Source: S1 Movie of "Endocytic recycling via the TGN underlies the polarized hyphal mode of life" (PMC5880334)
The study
The authors follow the chitin synthase ChsB, an integral membrane enzyme involved in building the cell wall, in living hyphae of Aspergillus nidulans. They combine fluorescent tags with mutations and drugs that affect different trafficking steps. Hyphae are tubular cells that grow by extension at the tip.

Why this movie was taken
It is part of the basic description of ChsB in untreated hyphae, alongside a marker of endocytosis. Green is GFP-ChsB, tagged at its own gene. Magenta is AbpA, an actin-binding protein that marks endocytic actin patches, fused to a red fluorescent protein (printed 'ApbA' in the frames); overlap looks white. There is one merged panel with many hyphae in the field. Each frame is a maximal intensity projection of a z-stack, taken every 2 min for about 80 min (41 frames). The clock is min:sec. Cultures were normally kept at 28°C. No scale bar is visible in the frames supplied.

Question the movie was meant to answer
Where are ChsB and AbpA relative to each other in hyphae, and how do their positions behave over time?

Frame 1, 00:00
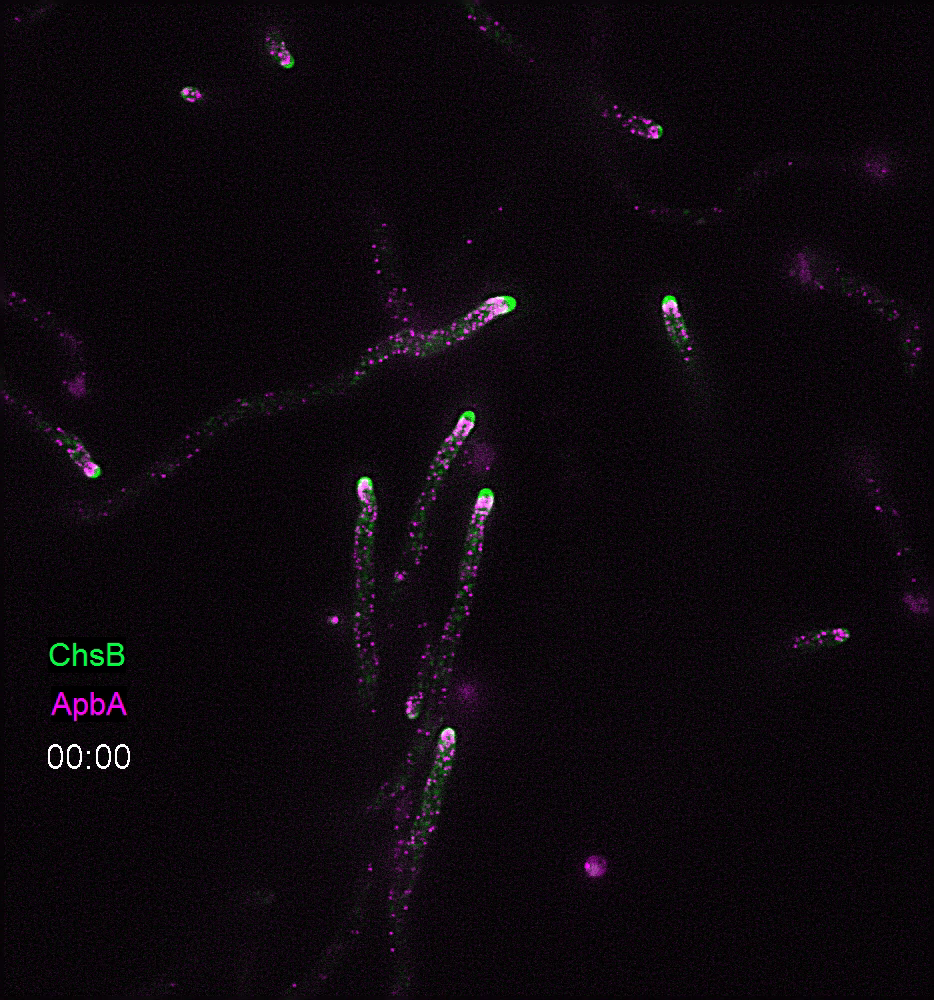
Each hypha of *A. nidulans* is a tubular cell that, as known from earlier work, builds new wall almost only at its apex. Secretory vesicles bring membrane and enzymes there, including chitin synthases such as ChsB, which spans the plasma membrane and extrudes chitin into the wall. Because a membrane protein would drift back or be left behind as the tip advances, the usual model has endocytosis just behind the apex retrieve it for redelivery. AbpA marks the actin patches that drive this uptake, so the movie tests whether ChsB and the uptake zone keep a fixed order over time.

The hyphae are already strongly polarized. In the brightest tips, ChsB forms a cap over the apical dome, largely free of AbpA, and AbpA patches crowd into a collar immediately behind it. Other work places ChsB both in the tip membrane and in the Spitzenkörper, the vesicle cluster just beneath it (PMC10163080), and this projection cannot separate the two. ChsB signal overlaps the collar, as expected if some ChsB enters the retrieval zone, although superimposed depths would also do this. Farther back, AbpA patches become sparse and ChsB is a faint, grainy signal, probably in internal compartments. A few tips show little or no ChsB cap; they may be growing slowly, or be tilted or partly out of the imaged volume. One frame cannot show growth or recycling.

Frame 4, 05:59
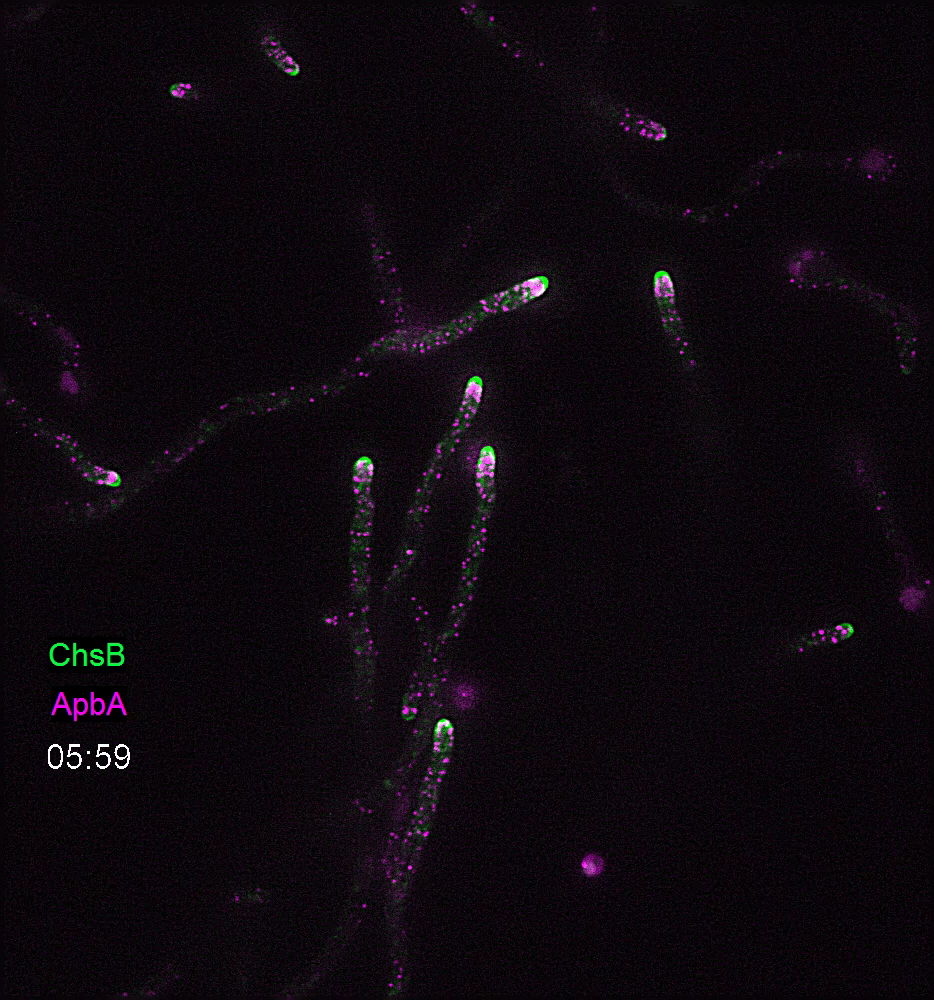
The hyphae are extending by apical growth, and the ChsB cap and AbpA collar advance with each tip in the same order. Over six minutes the fastest central tips gain about two hyphal widths, while the lowest bright hypha gains only about half a width. Older flanks and the branch point stay put, so new surface is added at the front.

The cap is not left smeared along the new flank, which fits delivery ahead balanced by retrieval behind, though the movie does not show vesicles or ChsB uptake directly. Actin patches in fungi typically last well under a minute, so the collar seen every two minutes is probably a succession of new patches assembling behind the moving apex. Cap depth and overlap with AbpA fluctuate from frame to frame without a trend.

The short hypha at the lower right now shows a clear ChsB cap that was barely visible at the start; it may have polarized more strongly, or its tip may have tilted into the imaged volume.

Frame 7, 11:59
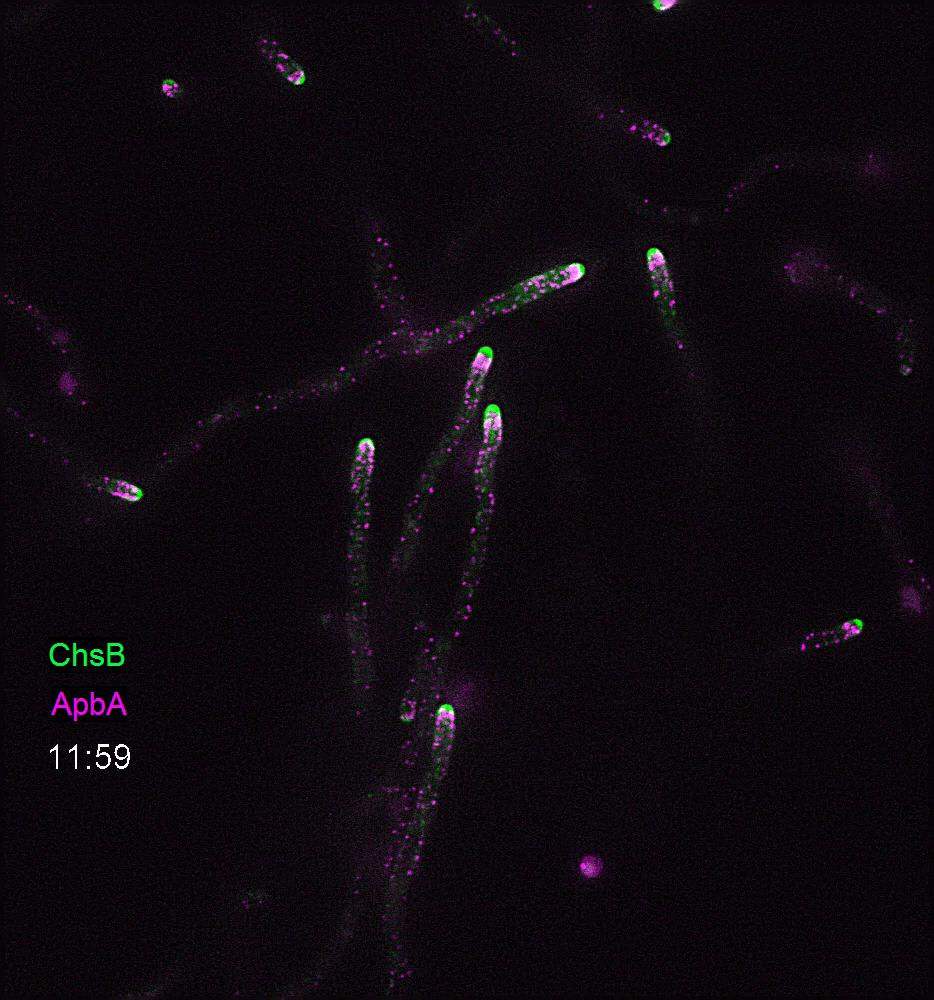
The growing hyphae keep delivery and uptake in the same order while the membrane beneath the machinery is replaced. The fastest central tips again gain about two hyphal widths in six minutes, more than the depth of their ChsB caps, so each cap now sits over surface that did not exist at 05:59. The old cap position lies in or behind the AbpA collar, with no bright ChsB ring left there. That rules out a cap permanently fixed to one stretch of wall. Recycling would explain it, but so would new synthesis with removal or dilution of old ChsB.

The slowest bright tips add less than one width yet keep the same order. Cap depth does not simply follow speed: the fast branch tip now has a thin cap, and the fast right-hand tip of the central trio a deep one. Farther back, AbpA patches form different patterns at each time point, consistent with rapid turnover.

Another ChsB-capped hypha has grown into view at the top edge.

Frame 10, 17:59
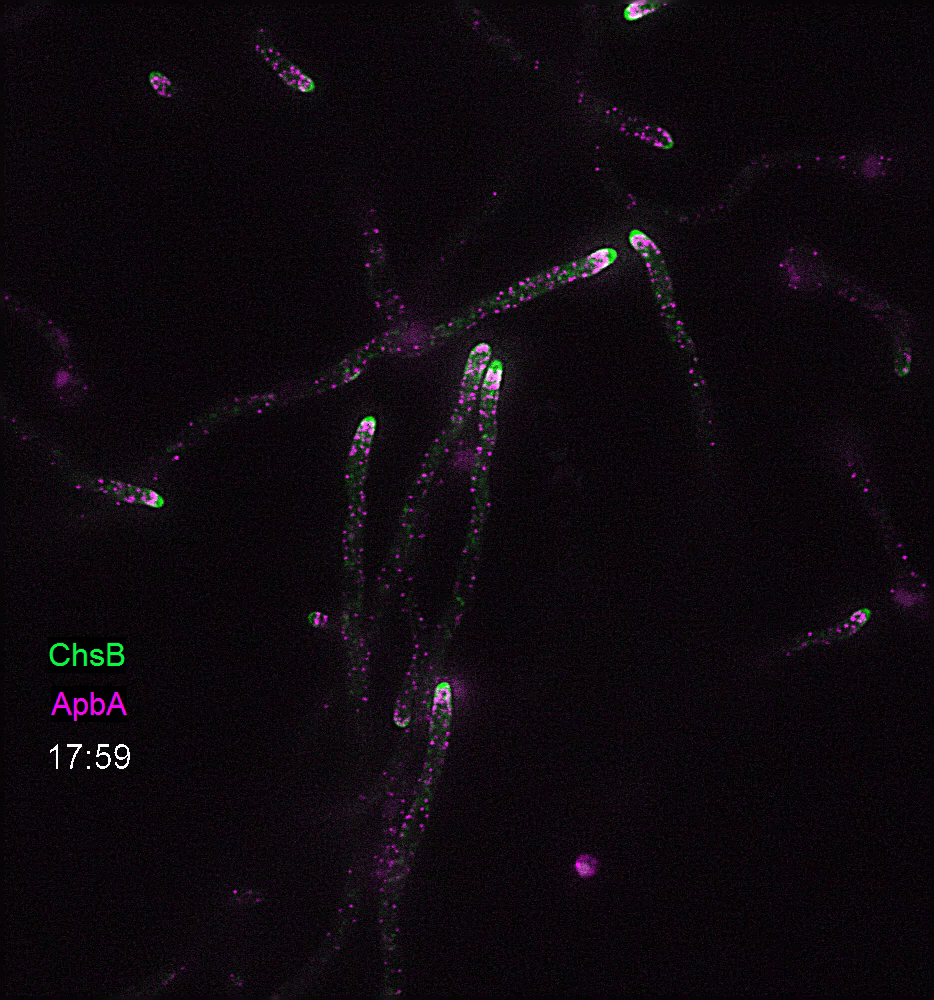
One hypha almost stops extending while its neighbours keep growing, which gives a comparison within the same field. The middle tip of the central trio advances only a fraction of a width. By 13:59 its deep ChsB cap has already shrunk to a thin rim, with AbpA patches lying closer to the apex, and the rim stays thin afterwards. The right-hand tip gains more than two widths beside it and keeps a distinct cap ahead of its collar.

Vesicle delivery has probably fallen in the stalled tip while uptake continues, but cap loss and arrest begin within the same two-minute step, so neither can be called the cause. A tip turning up or down would also look short and overlapped in projection. Growth in *A. nidulans* is known to come in pulses, so this may be a pause. Low growth and a thin cap coincide here, but the slow left tip keeps its cap.

Beside the left hypha, a short tip with AbpA patches and ChsB becomes distinct, either a new branch or a hypha entering the imaged volume.

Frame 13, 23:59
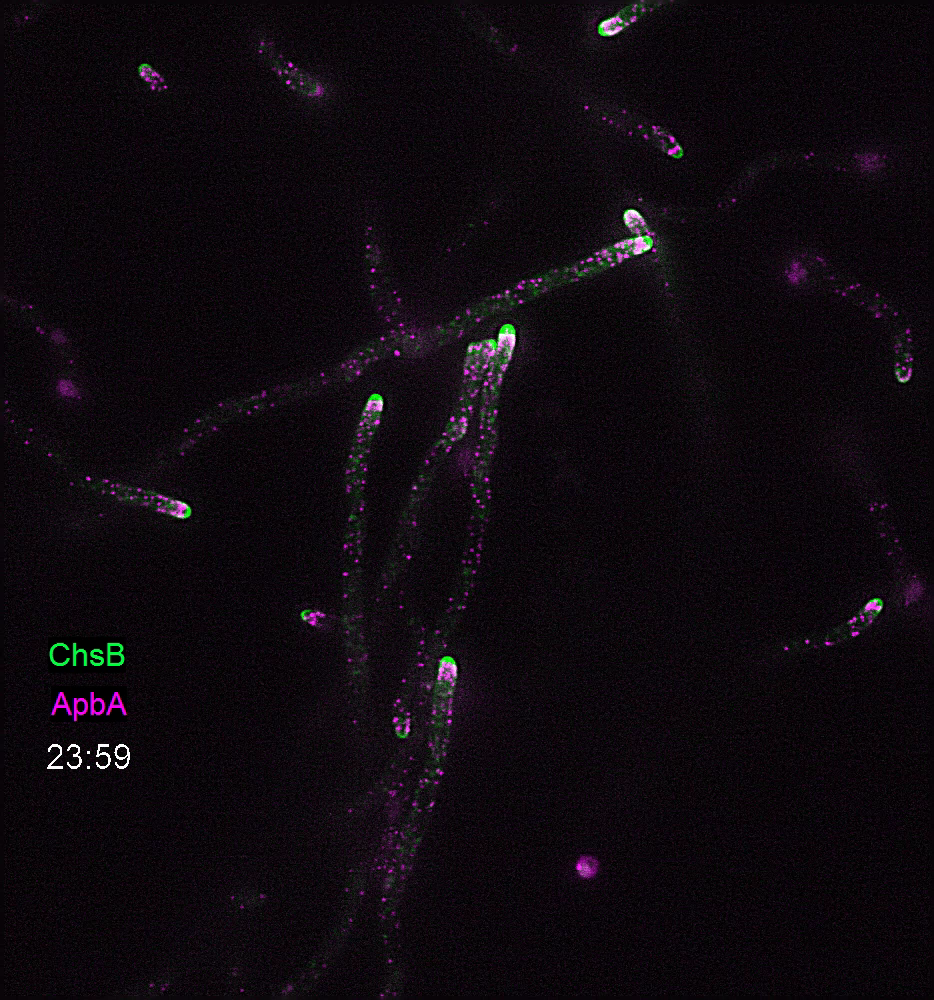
The stalled middle hypha of the central trio now reorganizes its polarity instead of simply resuming growth. Its apex broadens by 19:59, flattens by 21:59, and ends squared off with almost no net advance. ChsB thins along the front and is concentrated mainly at the corner nearest its neighbour, while AbpA patches scatter through the swollen end instead of forming a collar. By 23:59 a bulge rich in AbpA patches, with some ChsB, also stands out on the flank several widths back. The hypha has probably lost its single dominant growth site, and the corner and bulge may be competing new sites, perhaps early branches; neither has grown out yet. The broadening makes a mere tilt, raised earlier, less likely.

The right-hand tip beside it gains about two widths behind a deep ChsB cap, so the arrest is local to one tip. The fast branch tip meets or crosses another hypha in projection and keeps its cap-and-collar order. The short tip beside the left hypha now carries a clear ChsB cap pointing outward.

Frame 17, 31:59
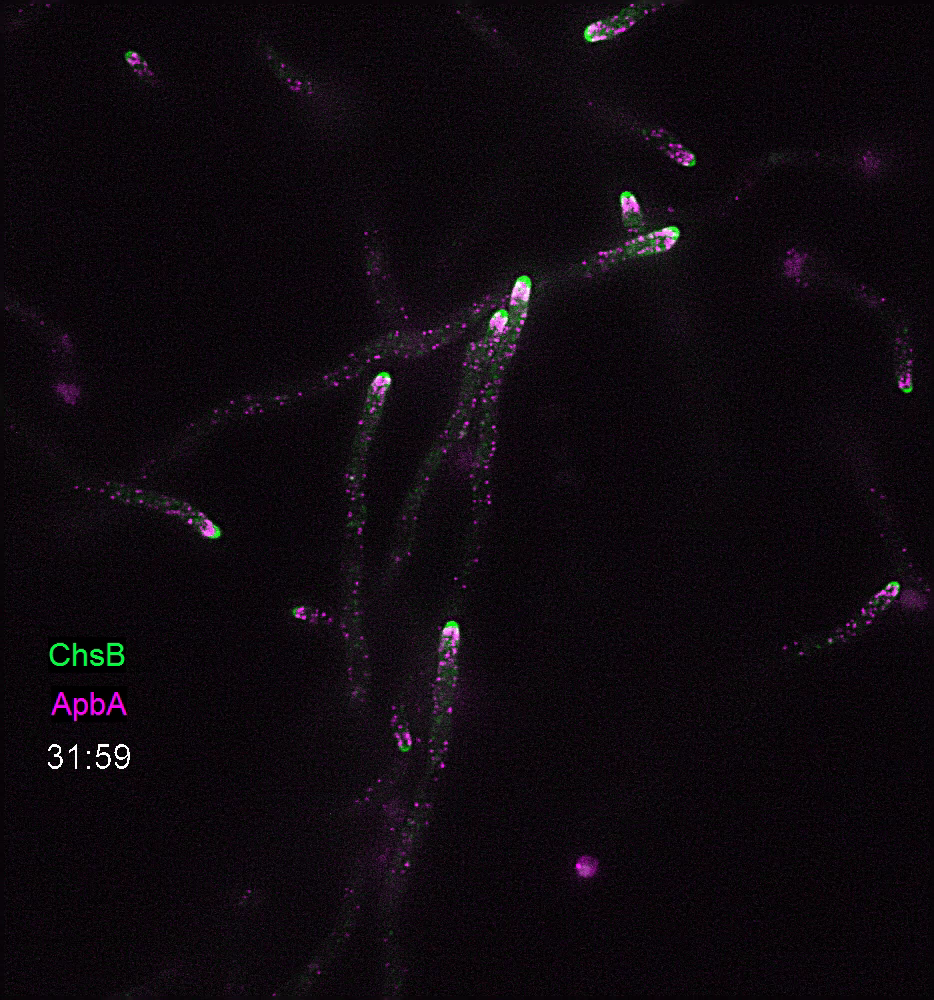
The stalled middle hypha of the central trio restores a single growth site and resumes extension from the corner nearest its neighbour. ChsB, already concentrated there, tops a small outgrowth at 25:59 while AbpA patches still scatter through the swollen end. By 27:59 the outgrowth is a rounded, narrower tip with a ChsB cap and a compact AbpA collar. It has gained about one and a half widths by 31:59, leaving the broad old end as a shoulder. At this sampling, ChsB focuses before the collar forms, so delivery probably marks the new site and uptake organizes around it, though the movie does not show cause. The flank bulge does not grow out, and its AbpA patches thin after 27:59, weakening the early-branch reading.

The fast branch tip also pauses briefly after passing the hypha it met. Its pace falls from about 0.7 to 0.2 widths per two minutes around 27:59–29:59, and AbpA patches then reach almost to the front of its ChsB; by 31:59 it is moving again. The crossed hypha nearly stops in projection too. Its end looks ring-like at 25:59, as if turned along the line of sight, then extends in a new direction. Contact or a turn in depth could explain both.

The right-hand trio tip keeps growing with its order intact. The short tip beside the left hypha advances slowly, with AbpA patches trailing back to that hypha, which favours a branch.

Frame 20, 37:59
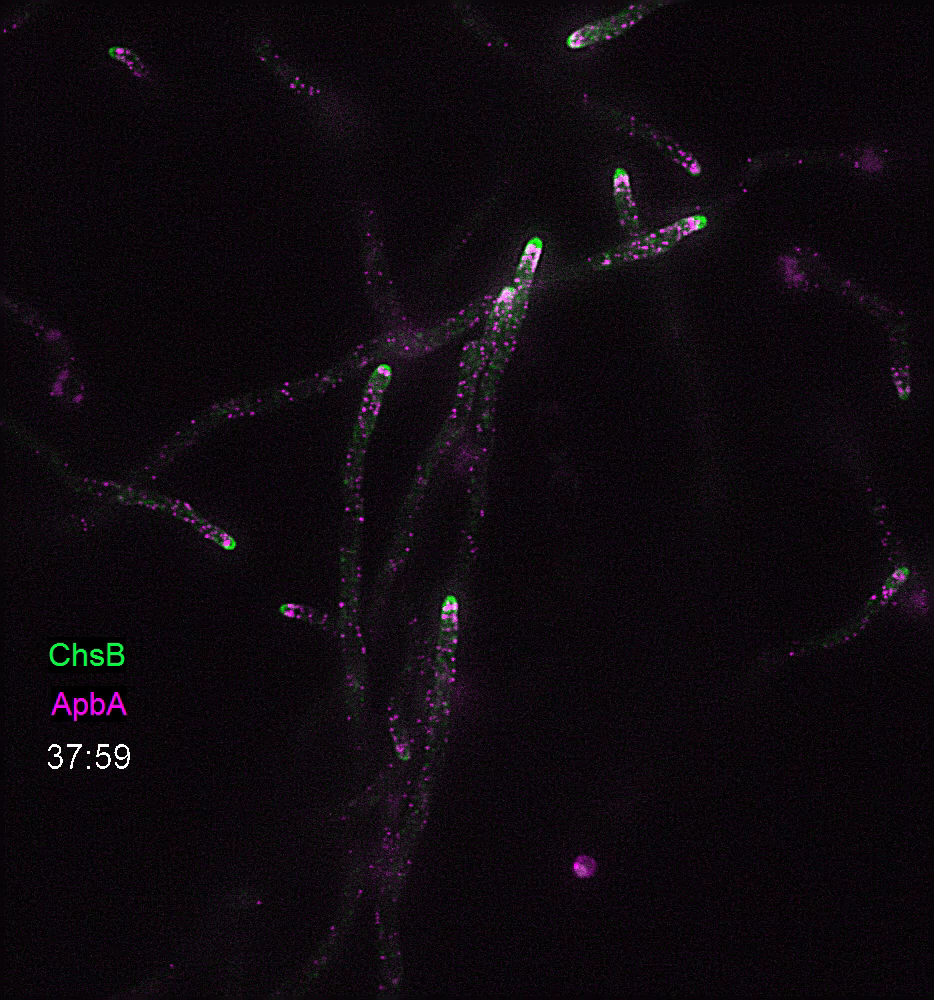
The middle hypha of the central trio keeps extending from its restored site, gaining just over one width by 37:59. It holds its ChsB cap and AbpA collar through 33:59. At 35:59 AbpA patches appear to reach the apex with little ChsB ahead of them, but ChsB dims at most tips in the field in that same frame, including tips that keep growing. A shift of focus explains that better than a fall in delivery. Some tips are still dimmer at 37:59, and the middle tip is also reaching another hypha and lies against its neighbour, so its weak cap there cannot be read as lost polarity.

The right-hand neighbour gains about two widths, with a deep cap ahead of its collar. The fast branch tip has recovered from its pause and gains nearly two, again with a clear gap between its ChsB front and the AbpA patches.

The left trio tip nearly stops, adding less than half a width after more than one in the previous interval. Its cap thins but persists. Because focus is poor in these last frames, the thinning is less certain than the slowing. Slow growth therefore again accompanies a weaker apex, though it need not remove ChsB completely.

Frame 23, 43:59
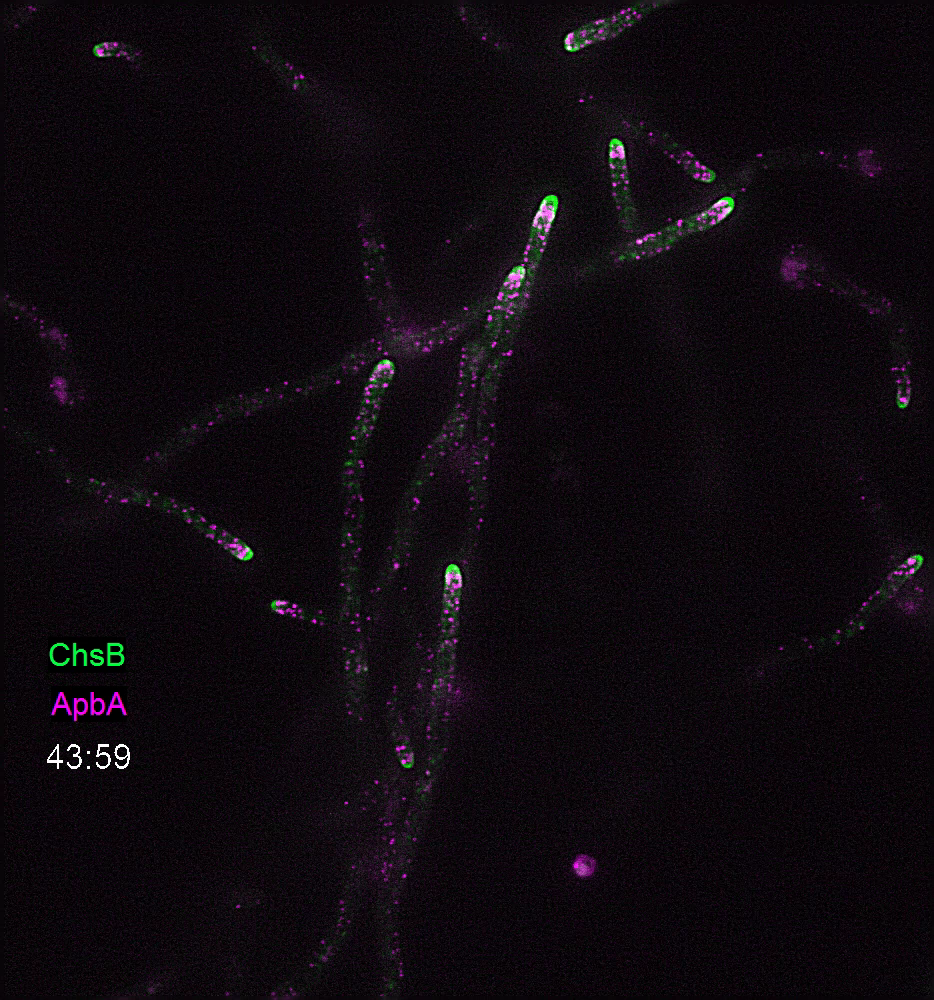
The middle hypha of the central trio shows its apical ChsB cap clearly again and keeps growing, so its restored growth site is stable through this interval. A cap lies ahead of AbpA by 39:59, when the other tips also sharpen, and the tip gains just over one width by 43:59 at a slow, even pace. The hypha it crosses has not stopped it.

The right-hand neighbour gains more than two widths with its order intact. The fast branch tip gains nearly two, with a strong ChsB cap and AbpA patches held behind it throughout, so the close approach of AbpA to its apex during its earlier pause has not returned. The left trio tip stays almost stopped with only a thin ChsB rim. The hypha at the top edge also barely advances, and its dense collar gives way to scattered patches as its ChsB weakens.

Strong caps and dense collars thus tend to accompany fast extension, although nearly stopped tips still retain some apical ChsB. That would fit uptake being matched to delivery, but brightness also depends on how well each tip lies within the imaged volume, and the movie measures neither flux.

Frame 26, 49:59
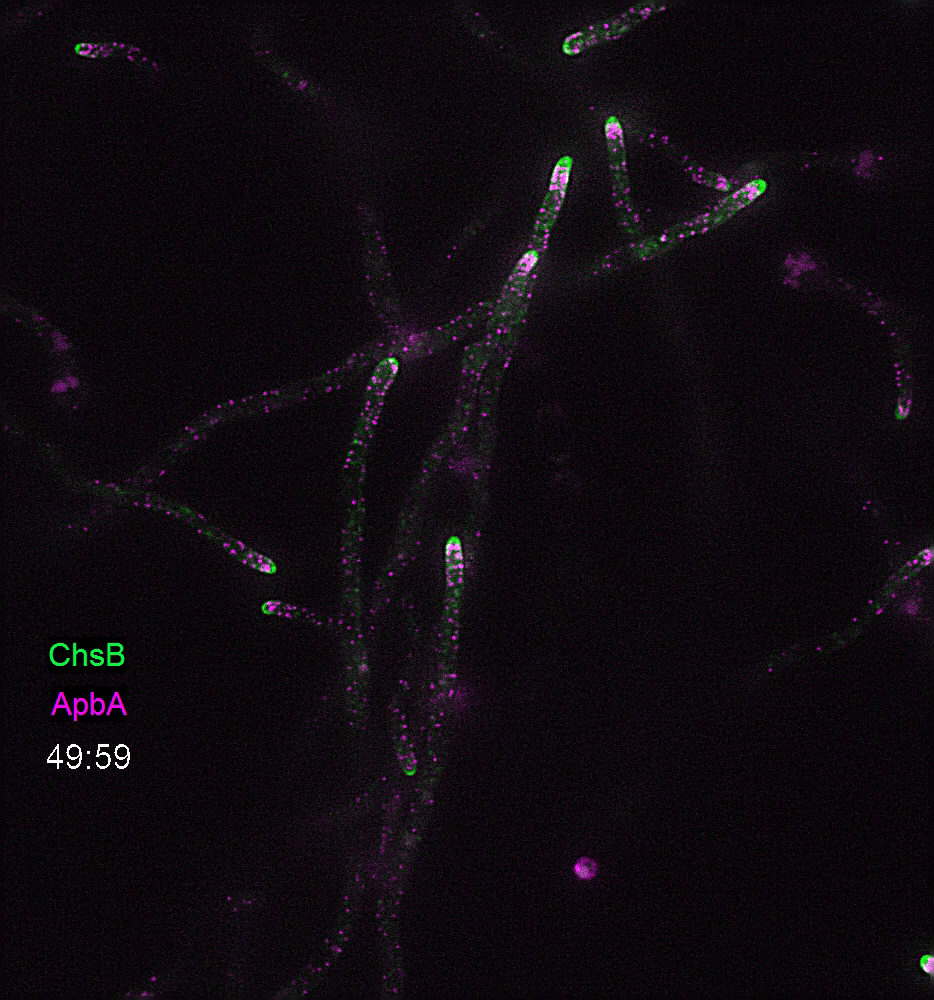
The growing hyphae keep their apical order, and a brief loss of ChsB is again better explained by focus than by a swing in delivery. The middle tip of the central trio loses its clear cap at 45:59, with AbpA patches reaching the apex. A strong cap and tight collar return at 47:59, and the cap is thinner by 49:59. Yet the tip creeps forward in small, similar steps, about one width in all. Most separate tips dim or blur at 45:59, so a slight focal shift is likely.

The right-hand neighbour gains over two widths behind a distinct cap. The fast branch tip, now well beyond the hypha it crossed earlier, gains about two widths and keeps its order, while a slow tip with little ChsB meets its flank in projection. The left trio tip and top-edge hypha remain almost stopped with thin ChsB rims, so their weak polarity persists beyond frame-to-frame fluctuation.

Another ChsB-capped hypha enters at the lower right.

